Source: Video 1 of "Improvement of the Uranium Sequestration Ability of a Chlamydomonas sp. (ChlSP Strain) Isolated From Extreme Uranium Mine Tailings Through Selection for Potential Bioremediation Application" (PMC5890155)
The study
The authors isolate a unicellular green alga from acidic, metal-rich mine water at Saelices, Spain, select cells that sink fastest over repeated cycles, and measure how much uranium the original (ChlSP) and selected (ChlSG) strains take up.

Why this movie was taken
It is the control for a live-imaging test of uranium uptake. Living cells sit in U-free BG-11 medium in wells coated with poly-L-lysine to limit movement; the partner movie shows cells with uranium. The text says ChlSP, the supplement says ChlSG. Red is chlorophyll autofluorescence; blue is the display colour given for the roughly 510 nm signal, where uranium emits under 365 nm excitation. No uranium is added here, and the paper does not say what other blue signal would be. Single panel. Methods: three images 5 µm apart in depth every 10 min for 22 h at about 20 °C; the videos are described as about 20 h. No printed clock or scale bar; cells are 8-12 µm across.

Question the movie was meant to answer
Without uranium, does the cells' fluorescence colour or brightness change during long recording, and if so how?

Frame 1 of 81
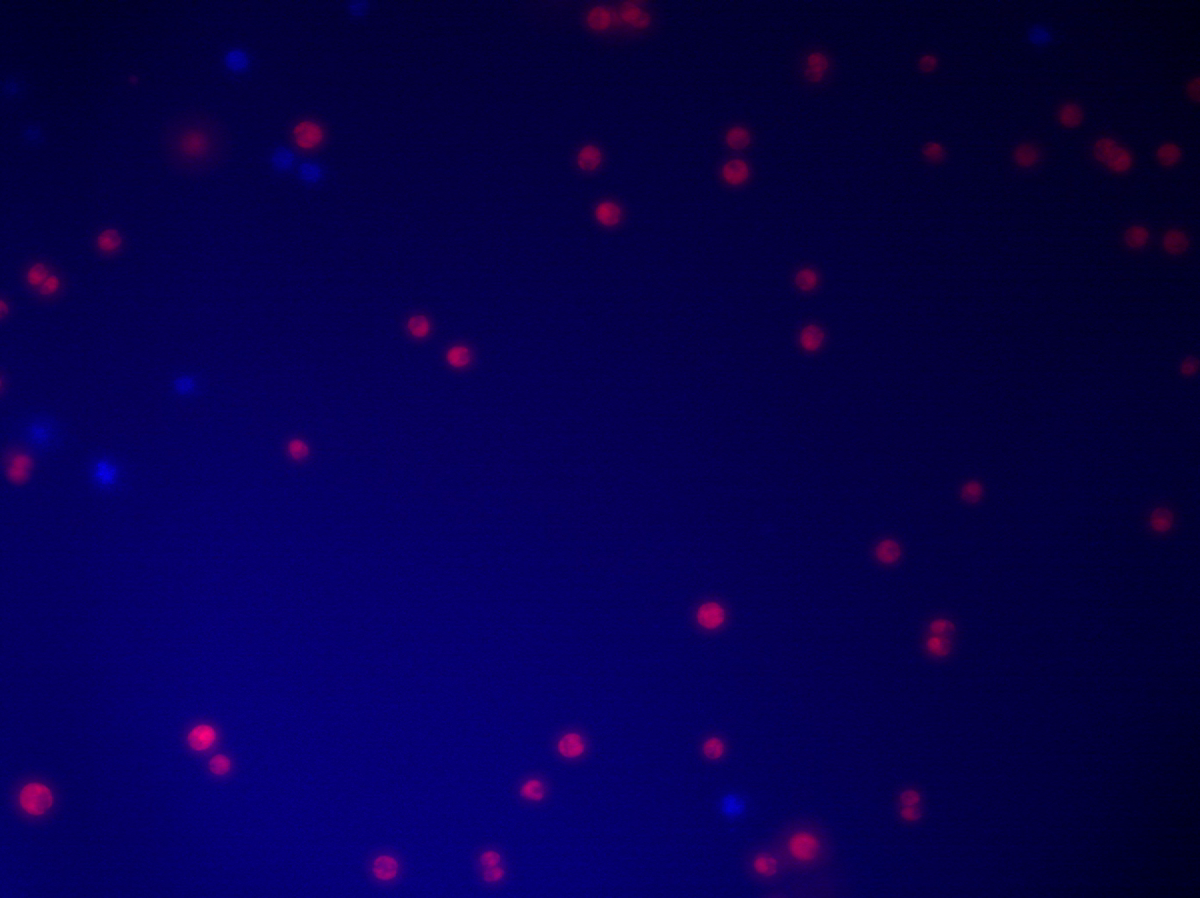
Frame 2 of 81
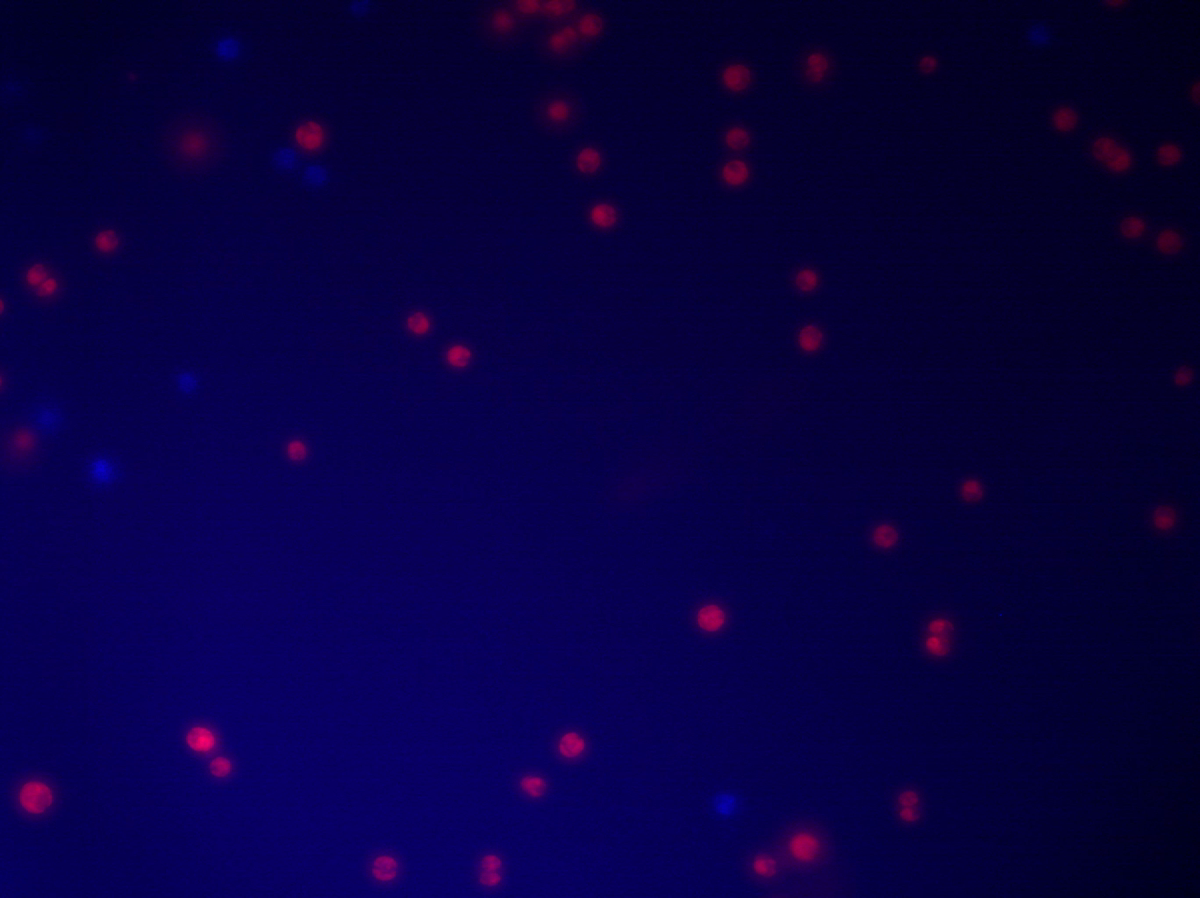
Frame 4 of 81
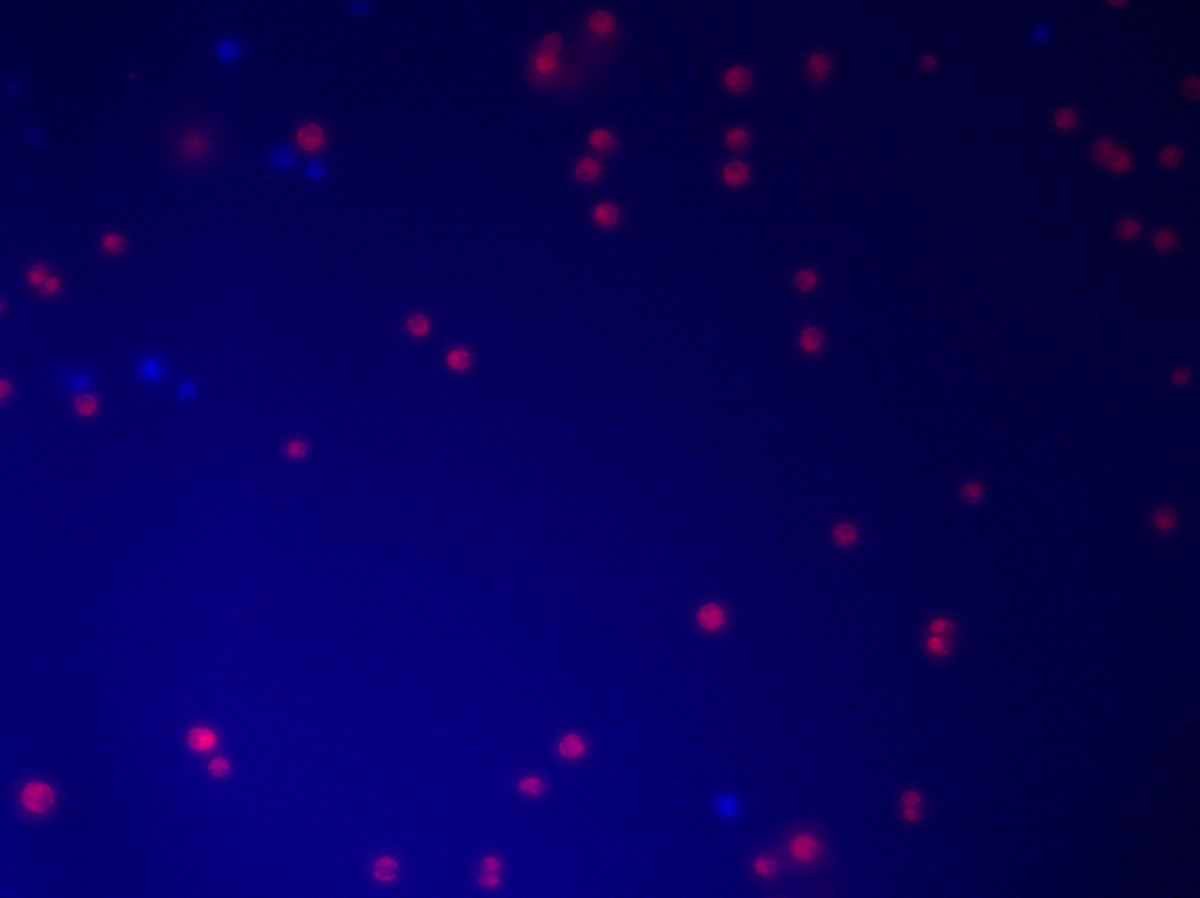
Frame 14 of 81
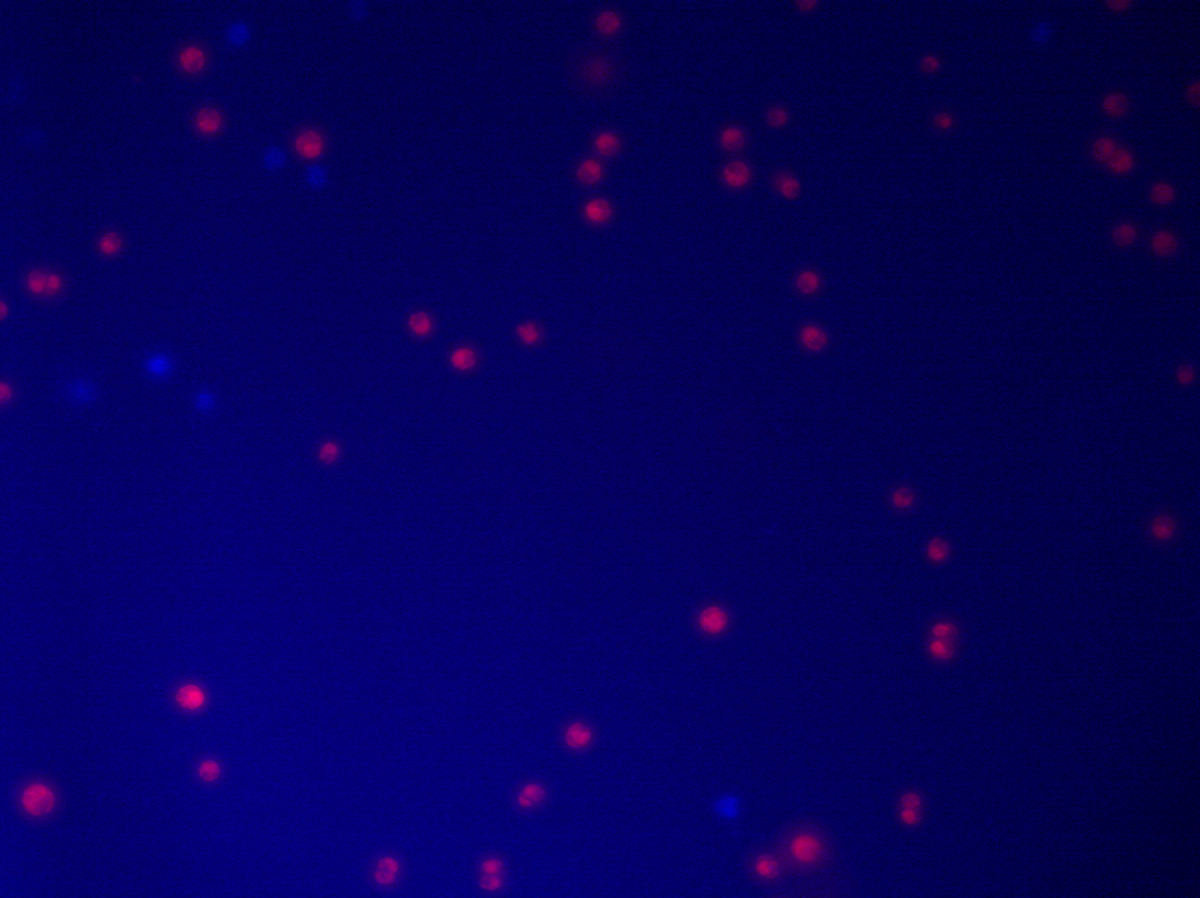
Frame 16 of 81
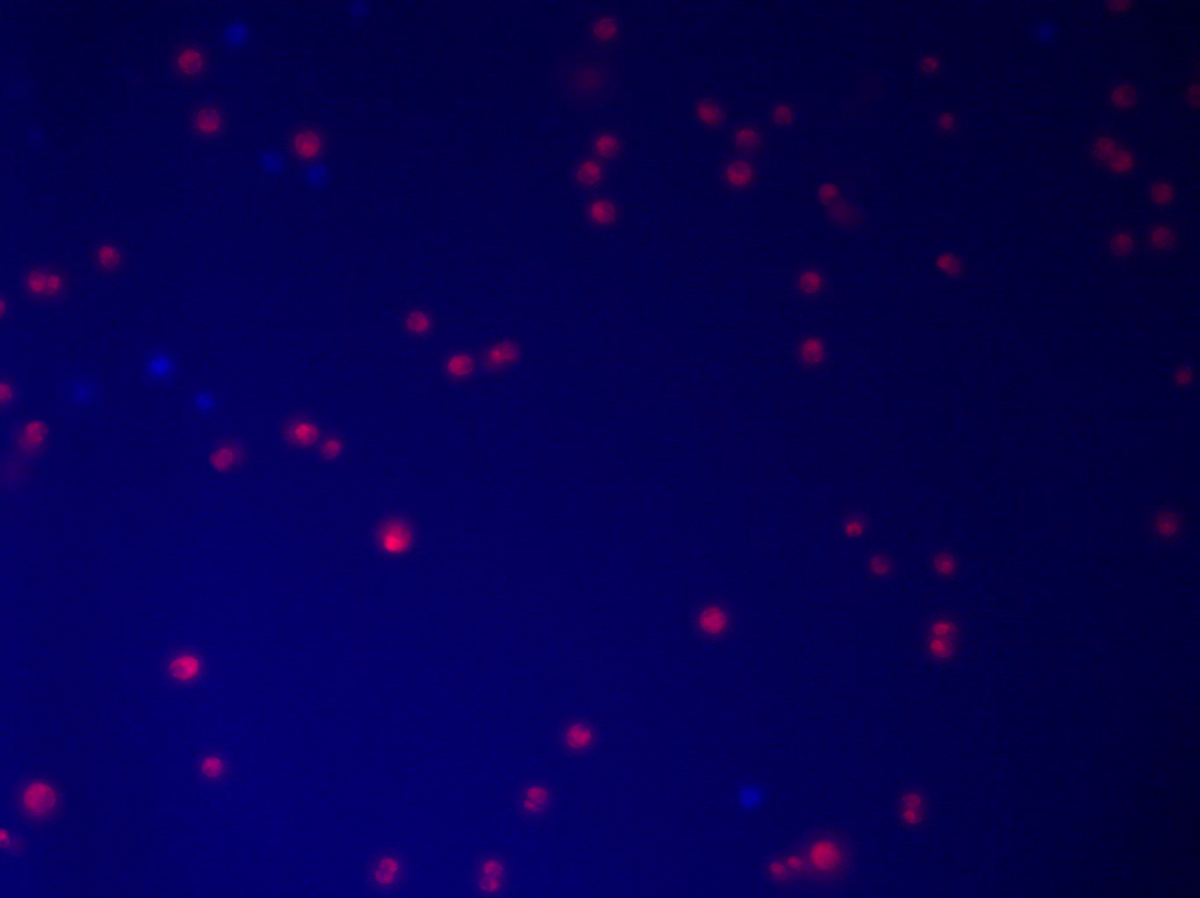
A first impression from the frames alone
One cell appears to shuttle, then anchor, then develop a multi-lobed chloroplast. Seen: through about frame 19 a large bright cell alternates between sites several diameters apart. From about frame 19-22 a similar cell stays near one site to the end, with small shifts. Its chloroplast looks like a horseshoe or two lobes at frames 59-62 and several lobes from 64-68 onward. Established: Chlamydomonas resorbs its flagella before mitosis, so it stops gliding and swimming before it divides. Inference: this may be a single-cell record of gliding, settlement and preparation for division, so anchorage here could reflect cell-cycle stage and not only poly-L-lysine. Identity across the early jumps is probable, not proven.

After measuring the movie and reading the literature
A parked alga's chloroplast changes, possibly before dividing
One large alga stays near one spot for most of the movie and late on its single bright chloroplast region becomes two and then several, perhaps the start of ordinary division, but many parked neighbours do not do this, so parking does not signal division.

The decisive tests, a nuclear stain, a view of the flagella and refocusing, cannot be run on this merged movie. What follows is therefore what one projected red image can support.

Chlamydomonas swims and glides on two flagella, resorbs them just before mitosis and divides inside the mother wall. The first reader proposed that one large cell in this uranium-free control shows that programme: shuttling, anchoring, then a divided chloroplast.

The sequence is partly there. The movie holds 41 distinct images, nearly all doubled. A large bright cell rests for three images, then changes place at each of the next seven. From frame 18 the lower-left site stays occupied. Its one bright spot becomes a crescent at 54-58, two spots at 60-62 and several from 64; a blind count agrees except that it falls back to one at 76-78. Turning the earlier pattern in the plane does not reproduce the later one (correlation 0.60 at best by frame 64).

Three things speak against the full story. First, at frames 16 and 18 two bright large cells are present, so the shuttler may not be the resident. Second, the largest change in pattern, at frames 62-64, comes with a 6.5 px shift, as rolling over would give; an electron micrograph of this strain shows a many-profiled chloroplast beside a single nucleus. Third, the order is wrong for anchorage as a sign of division: residence began about 16 images before the change and full stillness came after it.

The field gives a fairer test. Of 14 other fixed, initially single-lobed control cells, 6 gain lobes by one rule and 8 do not, although the rule misses some that look lobed; 3 to 8 gain them as thresholds vary. Cells that gain none also become stiller. In the uranium movie, where nearly all cells are fixed, 2 of 38 gain lobes. Anchorage is thus not specific to partitioning; the coating or flagellar adhesion suffices.

The contrast between movies looks strong unmatched (p = 0.003) but not when matched for size (6 of 13 against 2 of 15, p = 0.096), and it depends on threshold. I do not claim it.

I commit to early chloroplast partitioning in one resident cell at about 50%, rolling at about 35%, and anchorage as a sign of division at about 8%. The source paper plots intensity only. Chloroplast partitioning in single cells, with cilia lost first, is already published (PMC9448001). Little is new.

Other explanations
1. Out-of-plane rolling of an unchanged, cup-shaped or lobed chloroplast, about 35%. For: the spot changes direction earlier, the crescent could be a side view, the largest change comes with a 6.5 px shift, lobed profiles occur in a single-nucleus cell. Against: two spots are already present at f60-62, before the shift; other cells go from one to two or three regions while nearly still, e.g. (591,170) at 0.2-0.5 px per image. In-plane rotation alone is rejected.
2. Focus or projection change for the whole field, about 5%. Against: edge sharpness of non-gaining cells stays 0.62-0.77 with no step at f50-66. A small local focus change is untested.
3. Stress or light damage altering the chloroplast, about 10%. Not testable here.
4. For the parking itself: coating or ordinary flagellar adhesion unrelated to division, about 80%. For: non-gaining control cells also become stiller, e.g. (735,139) 2.5 to 0.6 and (611,717) 1.3 to 0.4 px per image; nearly all uranium-movie cells are fixed.
5. Shuttler and resident are different cells, about 35%: two candidates at f16 and f18.
6. Gliding as opposed to swimming cannot be told at this frame rate.

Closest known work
Nearest: PMC9448001 (passages opened). Same: single immobilised Chlamydomonas followed by chloroplast autofluorescence and brightfield through multiple fission, cilia resorbed first. Differs: C. reinhardtii, minutes-scale imaging, furrows identified. PMC3273483 (opened): flagella resorbed just before S/M in synchronised cultures, regrown after. PMC8774182 (opened): trapped cells; states cells are immotile in division and swim otherwise. PMC13086578 (opened): chloroplast autofluorescence through two divisions. PMC7759384 and PMC3679542 (abstracts only): flagellar adhesion and gliding. PMC9562223 (abstract only): uranium stress in C. reinhardtii. Left as new: only that the likely sequence appears, undescribed, in this mine strain's control movie; no new biological principle.

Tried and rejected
Whole-field focus shift: edge sharpness steady. Stage drift: about 4 px, far below the early moves. Repeated frames: real, halve the independent images. In-plane rotation: rejected. Identity by brightness: fails at f16-18. Stillness as a sign of division: rejected. Hatching of the lobed neighbour at (832,866), gone between f74 and f76: no daughters seen, not used. Lobe rule as a test of the difference between movies: fragile, significant after size matching in 4 of 9 settings only. The rule also misses cells that look lobed late in the gallery, e.g. (613,217), so '8 of 14 without lobes' is an upper figure. Two control sites go from several to one (2 of 2), each an early pair that became one cell at (41,279) and (1109,156): sites do not always hold one cell. Automatic steps for the target at f34-52 include merges with passing cells. The first lobe script returned nothing.

